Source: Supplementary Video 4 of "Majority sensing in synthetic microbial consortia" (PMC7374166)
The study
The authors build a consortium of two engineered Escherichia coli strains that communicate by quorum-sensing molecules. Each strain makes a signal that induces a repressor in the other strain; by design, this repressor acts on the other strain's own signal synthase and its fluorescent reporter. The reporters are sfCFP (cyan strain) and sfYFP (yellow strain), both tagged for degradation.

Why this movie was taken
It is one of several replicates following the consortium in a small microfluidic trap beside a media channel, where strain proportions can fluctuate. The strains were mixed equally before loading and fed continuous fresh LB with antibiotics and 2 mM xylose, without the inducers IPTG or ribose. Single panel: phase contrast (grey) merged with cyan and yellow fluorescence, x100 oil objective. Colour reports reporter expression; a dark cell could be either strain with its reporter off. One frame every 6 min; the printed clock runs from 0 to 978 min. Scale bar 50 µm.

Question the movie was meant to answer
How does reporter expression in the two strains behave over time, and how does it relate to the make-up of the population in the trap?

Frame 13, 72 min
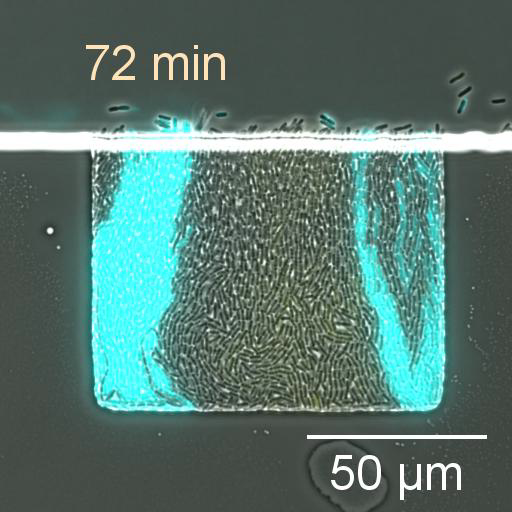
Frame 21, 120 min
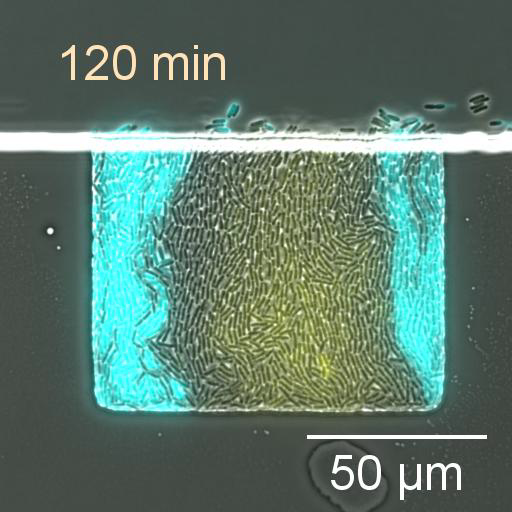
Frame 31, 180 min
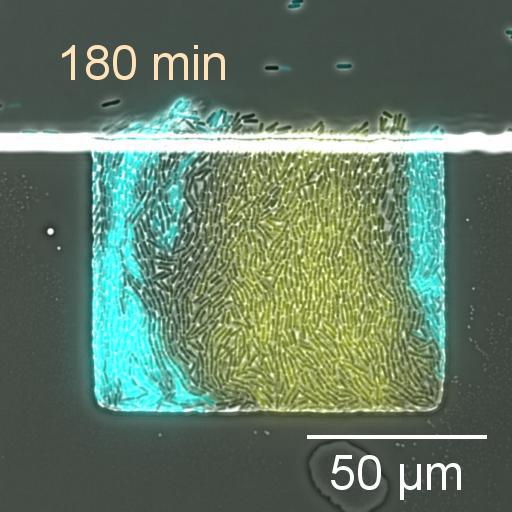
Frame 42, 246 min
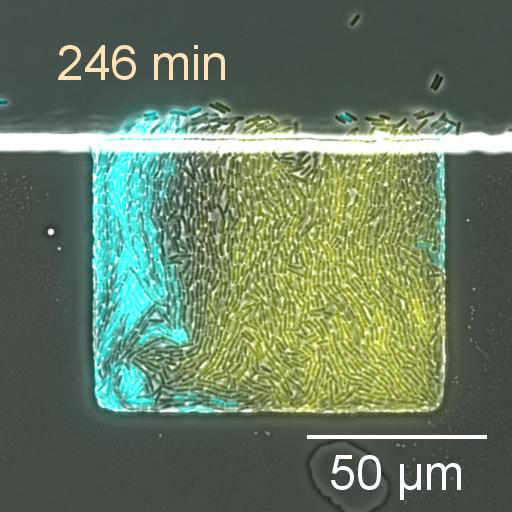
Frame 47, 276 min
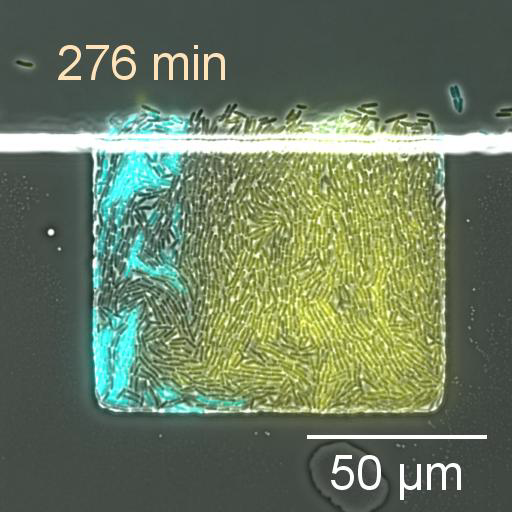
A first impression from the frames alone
YFP dimming forms a belt only about 10-20 µm wide next to CFP domains, narrower than a freely diffusing signal should give. Frames: as YFP rises in the block (108-246 min), cells next to either CFP domain stay nearly dark, the belt is wider beside the larger domain, and the flank gains YFP once the smaller domain drains. Knowledge: small quorum-sensing signals should cross a trap this size in seconds to minutes, so a nearly uniform level is expected unless loss is strong. Inference: rapid loss to the channel, a sharp response threshold, or silent CFP-strain or related lineages in the belt could create the edge. A short interaction range would make the circuit sense local neighbourhood rather than trap-wide strain ratio.

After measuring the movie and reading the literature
Bacteria switch off mainly beside their rival's patch
In four of four chambers shared by two engineered bacterial strains, yellow cells closest to glowing cyan neighbours were dimmer and brightened over roughly 10-35 micrometres, which suggests, without proving, that a chemical signal acts on the local neighbourhood more than on the whole chamber.

What cannot be tested here comes first: no movie lacks the signal-destroying enzyme, changes flow or marks the strains, so the mechanism is inferred.

What is seen: yellow-strain cells beside cyan-on domains are dimmer. In frames 19-42 YFP climbs smoothly from the CFP boundary, reaching half of plateau at 11-14 um on the left and 4-6 um on the right, and near-plateau at about 13-38 um. That is a gradient, not a sharp 10-20 um belt. It repeats in 3 of 3 other majority-wins movies opened. The right flank, one domain, returned to ordinary wall values as its cyan cells drained.

Several measurements go against a simple story. Belt width does not follow domain size: Video 5's 61-67 um domain has a half-distance of 0-4 um, and the right-flank distance stays put as that domain shrinks. In Video 3 yellow cells close to thin cyan strands are fairly bright, and its edge does not sharpen while CFP falls. The blur floor, 6-12 um in 20-80% width, takes up much of the zone.

For a local signal: in Video 1 the yellow edge sharpens after CFP switches off, 10-16 um to mostly 3-5 um, although the strain boundary remains; in Video 5 the change is partial and overlapping. So 1 of 2 is clear, and the cyan slab was also thinning. In the one minority-wins movie opened, where fluorescence requires the other strain's signal, cyan is brightest next to the yellow domain and fades over about 10 um, the mirror image expected of a short-range signal.

A diffusion model with loss only at the trap mouth fits poorly in 4 of 4 traps; an internal decay length of 5-8 um fits better, and still does in 3 of 4 once the first 7 um are excluded. The fits are modest and the length itself should not be trusted.

The reader found the short range surprising. The paper supplies a likely reason: both strains carry AiiA, a lactonase that destroys both signals and is induced by the xylose in the medium. Silent cyan-strain cells may still widen the upper-left zone.

The paper shows the gradient in Fig. 6a but plots only trap averages, there and in Supplementary Fig. 9, and its model omits diffusion and degradation. Short-range signalling in near-identical chambers is published for absorbed peptides, and distance-dependent AHL response is known. This is a new case of a known kind, useful mainly as a caution that a 'majority sensor' may partly report its neighbourhood.

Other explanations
1. Silent CFP-strain cells or a slow yellow lineage in the belt (about 15% as main cause; may add to the upper left). For: dark cells carry no strain marker; the upper-left belt in frames 34-42 is wide and disordered; the left zone is wider than in other traps; no clean size dependence. Against: graded YFP, right-flank recovery (1 domain), sharpening in Video 1, reciprocal gradient in Video 6.
2. Optical blur, ragged edges, display scaling (sets about the first 6-8 um; about 5% as sole cause). For: Video 5's zone is close to the CFP-off floor. Against: left-belt Y goes near zero, whereas light spill would raise it; the same fit on CFP-off edges gives R2 of at most 0.16, or 0.04 after the 7-um exclusion.
3. Free diffusion with loss only to the channel plus a sharp threshold (about 5%). Against: poor fits even with Hill n up to 6-10, and no longer reach at the back wall. For: after the 7-um exclusion Video 3 cannot exclude it. No flow change was available.
4. Growth, dilution or reporter lag carried by cell movement (about 10% as main cause). Against: the gradient follows the CFP boundary on both walls for over 2 h. Cells were not tracked, so not excluded.

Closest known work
Nearest: PMC8055654 (opened), van Gestel 2021. B. subtilis in 100x60 um side-open chambers, YFP response against distance from producer clusters; micron-range when signal is absorbed, 87 um for a non-absorbing system; suggests enzymatic degradation may also limit range. Differs: peptide signals, uptake not lactonase, activation, constitutive strain markers.
PMC7228966 (opened), MISTiC 2020: E. coli AHL sender/receiver, response falls with separation of 25-250 um; channel loss and signal degradation shape the gradient. Differs: separated chambers, coarser distances, activation.
PMC7374166 (source, opened): same data, no spatial measure.
PMC4858293 and PMC8926250: seen in search only, not opened.
Left as new: only the measured gradient at touching domains of this AHL mutual-repression circuit; the principle is known.

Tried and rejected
A check distances: scale bar misread; redone in checks. A check failed on missing values, rerun as a check. Video 5 20-80% width with CFP on (0.3-4 um) is invalid because Y never falls below 20% there (light spill). Belt width growing with domain size: rejected across traps and on the right flank over time. Longer reach at depth, as channel loss would give: not seen. Could not be run: cell tracking (motion near the mouth is large at 6-min frames), AiiA-free or flow-change control, strain markers.

